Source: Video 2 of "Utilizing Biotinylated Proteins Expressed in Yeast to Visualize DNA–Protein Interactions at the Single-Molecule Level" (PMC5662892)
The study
The authors biotinylate Avi-tagged proteins in budding yeast with the ligase BirA, purify them, label them with streptavidin-coated quantum dots (Qdot705) and image them with DNA by TIRF microscopy.

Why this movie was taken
It tests labelled RPA, a single-strand DNA binding protein, on single-stranded DNA. No cells are present. DNA made by rolling circle replication is tethered by its 5' biotin end to a coverslip in a flow cell. RPA-Qdot705 (0.1 nM) was incubated for 5 min, then imaged under 100 µl/min buffer flow, left to right in the paper's diagram. Single greyscale panel: bright signal is Qdot705, excited at 405 nm; no DNA stain is described. Qdots can also stick to the coverslip as background. Methods give 100 ms exposure and 100 ms interval; no clock is printed and the file's 6 frames may be a subset. Scale bar 10 µm.

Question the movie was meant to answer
Where is Qdot signal seen in the flow cell, what shape does it take, and does it change over time under flow?

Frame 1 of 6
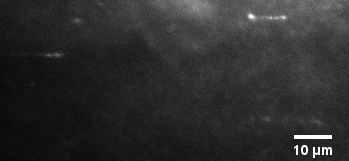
The system is a reconstituted protein-DNA complex: yeast RPA, the eukaryotic single-strand DNA binding protein, on long single strands made by rolling circle replication and held to the coverslip by a 5' biotin. In cells, RPA coats single-stranded DNA exposed during replication and repair. Other work shows that its subunits grip the strand through several OB folds with sub-nanomolar affinity, covering roughly 30 nucleotides and melting hairpins. Naked single strands tend to coil, so bound RPA together with flow drag should help hold them extended. The experiment asks whether RPA still binds such DNA when carrying a Qdot705, and whether it stays bound under flow.

At this moment RPA-Qdot appears arrayed along a few extended strands. The clearest carries signal over about 9 µm, with a strong focus at one end, a weaker one at the other and beaded signal between, as expected from several RPAs on one molecule. Two fainter linear arrays lie roughly parallel to it, consistent with alignment by flow. The uneven signal probably reflects sparse or clustered labelled RPA, or locally coiled DNA. Since the DNA is unstained, its path is inferred; isolated spots could be RPA on compact DNA or Qdots stuck to glass. One frame cannot show which end is tethered, or whether binding is stable.

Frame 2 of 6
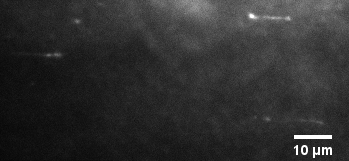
The RPA-coated single strand seems to stretch as an anchored polymer, with its labelled RPA carried along. On the clearest molecule the strong focus barely moves while the far end shifts about 1 µm downstream, lengthening the array from about 9 to 10 µm. The brightest bead between them moves roughly half as far, as expected if RPA rides at fixed places on a strand stretching away from its anchor. This suggests that the strong focus marks the 5' biotin tether, perhaps with coiled, RPA-rich DNA beside it, and that the weaker focus rides near the free end. The signal between them looks smoother while the isolated spot stays sharp, so the DNA probably moved during the exposure.

The lower strand advances less, by about 0.4 µm, and shows a more continuous line. A shared change in flow drag could explain both, though thermal fluctuation cannot be excluded, nor RPA sliding, from two frames. The left-hand array and the isolated spot hardly move; the spot fits a Qdot stuck to glass or RPA on compact DNA. No array is lost, so most labelled RPA evidently stays bound over this interval.

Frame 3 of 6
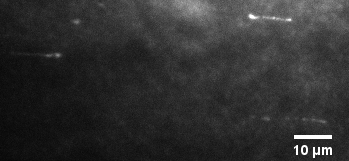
The RPA-bearing strands keep moving as flexible polymers held at one end, while the labelled protein stays on them. On the clearest molecule the strong focus holds its place and the opposite end swings sideways by a few tenths of a micrometre, with little change in length. That pivot supports a tether near the strong focus, and sideways motion points to thermal bending or uneven flow rather than drag stretching the strand further. The beads between are sharper again, probably because the DNA moved less during this exposure.

The lower strand's far end reaches nearly 1 µm further downstream, and its signal breaks into separate beads. That downstream part also brightens by about a third, while the left-hand array does not, so the beading is no sign that RPA has left. The DNA probably lies closer to the glass, deeper in the evanescent field, or more of its Qdots are emitting; sparse labelled RPA would explain the gaps between beads.

The left-hand array has its brightest foci at the downstream end, with a faint tail upstream, so a strong focus does not mark the tether on every molecule; there it may be RPA on a coiled free end. No array is lost.

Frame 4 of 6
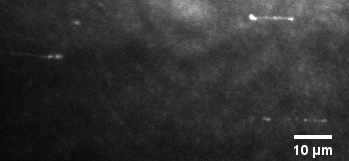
The anchored single strands swing back into line with the flow and keep their labelled RPA. On the clearest molecule the far end returns sideways by about 0.5 µm relative to the strong focus, so the deflection seen earlier was reversible bending about a tether. The strand also lengthens by about 0.5 µm, to a little over 10 µm, its longest so far, and its inner beads spread roughly in proportion, which fits stretching of DNA with RPA fixed on it. The lower strand's tip swings the same way by a similar amount and its downstream beads advance about 0.3 µm. Shared motion on two separate molecules favours a small change in flow over independent thermal bending, though two strands cannot settle it. The isolated spot, the left-hand array and the strong focus all shift together by about 0.3 µm, probably stage drift rather than DNA motion.

RPA along the lower strand now appears as more distinct beads, and the left-hand array's two downstream foci are better separated. The isolated spot and the lower strand's nearly fixed upstream focus sharpen too, so better focus probably contributes; straighter or steadier DNA may add to it. No array is lost, so there is no clear sign of RPA dissociating.

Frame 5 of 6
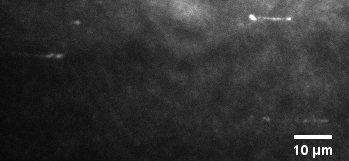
The clearest RPA-bearing single strand recoils toward its anchor, as expected of a flexible polymer whose stretch by flow competes with thermal recoil. Its far focus moves back toward the fixed strong focus by about 0.5 µm, undoing roughly a quarter of the lengthening since the first frame. The beads between draw in by amounts proportional to their distance from the strong focus, so the whole segment contracts about that anchor and RPA keeps its places on the DNA. The lower strand's downstream beads stay nearly where they were, and its tip may reach slightly further. A common change in drag would be expected to move both strands, so this argues for some independent fluctuation, though unequal flow or DNA length could also make the responses differ. The isolated spot and strong focus hold position, so drift does not explain the shortening.

The lower strand's brightest beads lose about a third of their peak while its downstream signal as a whole falls only slightly, and the array keeps its extent. The light is therefore mostly spread out rather than lost, which fits motion during the exposure better than RPA leaving; blinking or loss of a few RPA cannot be excluded. On the left-hand array, the upstream of the two bright foci smears obliquely, probably because that DNA segment moved while being imaged. All three arrays persist, so most labelled RPA appears to stay bound as the DNA stretches and recoils.

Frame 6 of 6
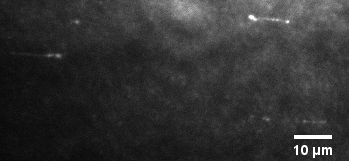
The tethered single strands keep bending with labelled RPA still on them. On the clearest molecule the far focus swings sideways by about 0.7 µm while the strand shortens by only 0.2–0.3 µm, and the inner beads swing less than the tip, so this segment mainly pivots about its anchor. The strong focus stays in place and resolves more clearly into two lobes about 1.2 µm apart along the strand; it was already elongated this way, which fits several RPA-Qdots on coiled DNA beside the tether, though Qdots stuck to the glass there could add to it.

The lower strand's downstream beads swing the same way by 0.2–0.4 µm while its upstream focus stays put, and they slip back upstream by about 0.3 µm. This shared swing suggests a small change in flow acting on both molecules, although two strands could agree by chance. The beads are only slightly sharper and their summed signal is almost unchanged, so there is no further sign of RPA loss. The left-hand array's oblique smear fades, consistent with that segment moving less during this exposure.

Over these six frames, RPA-Qdot forms persistent beaded lines whose shapes fluctuate under flow. That fits stable binding, but the series is too short to measure dissociation or exclude exchange.

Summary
In this reconstituted system, RPA carrying a Qdot appears to bind long single-stranded DNA tethered at one end. RPA holds the strand through several OB folds, and buffer flow pulls against the DNA's thermal recoil. In frame 1, labelled RPA marks three roughly parallel lines along the flow, the clearest about 9 µm long. That strand lengthens to a little over 10 µm by frame 4, shortens by about 0.5 µm in frame 5, and its far end swings sideways by about 0.7 µm in frame 6. Its strong upstream focus stays nearly fixed, probably at the tether, and in frames 4–6 the beads between move roughly in proportion to their distance from it, as expected of RPA riding at fixed places on stretching DNA. The lower strand's downstream end advances about 1.6 µm by frame 5, then slips back slightly; its beads brighten in frame 3 and blur in frame 5 with little loss of total signal. The left-hand array mainly changes in focus shape. All three arrays persist, so most labelled RPA appears to stay bound. No clock is shown; at the stated acquisition rate, consecutive frames would span only about a second, longer if frames were skipped.

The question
The movie answers the question partly. RPA-Qdot signal occurs as three uneven, beaded lines along the flow, plus an isolated spot that could be RPA on compact DNA or a Qdot stuck to glass; frames 1, 4 and 6 show this best. The lines change shape: the clearest strand lengthens through frame 4, mostly between frames 1 and 2, shortens in frame 5 and bends in frame 6, while the lower strand extends through frame 5. None disappears. Linear, flexing signal supports RPA bound to tethered DNA, but the DNA is unstained and no RPA-free or DNA-free control is shown here. Six frames cannot give dissociation rates or exclude exchange. In other work, RPA stays on single-stranded DNA for over two hours without free protein but exchanges quickly when free RPA is present (PMC3912175), so persistence over a second is expected and tests little.

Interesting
The strong focus lies upstream on the clearest strand but downstream on the left-hand array. In Video 1 of the same paper, apparently the same assay, a long strand has a faint upstream part and bright foci near a downstream end that travels several micrometres, and it passes close to a bright spot that stays put. The left-hand pattern is therefore not unusual, whereas the strong upstream focus could include Qdots stuck to glass beside the tether. The left-hand array's small movement might mean its downstream end is stuck too. Confidence is low; stopping or reversing flow would show which ends are fixed.

The lower strand has a dim stretch of several micrometres between a nearly fixed upstream focus and mobile downstream beads. This could be DNA with little labelled RPA, DNA above the evanescent field, or two separate molecules. The gap is moderately certain, its cause is not. An independent DNA label and more RPA-Qdot would test this.

The two right-hand strands partly move together: both extend up to frame 4 and both swing the same way in frames 4 and 6, but only one shortens in frame 5. Shared flow changes and independent thermal motion may both act. In Video 1, two strands change length in opposite senses over much of the recording, which shows that independent motion can dominate. Confidence is low to moderate, given so few frames. Long recordings at several flow rates and RPA concentrations would separate the two and show whether RPA alters DNA stiffness.

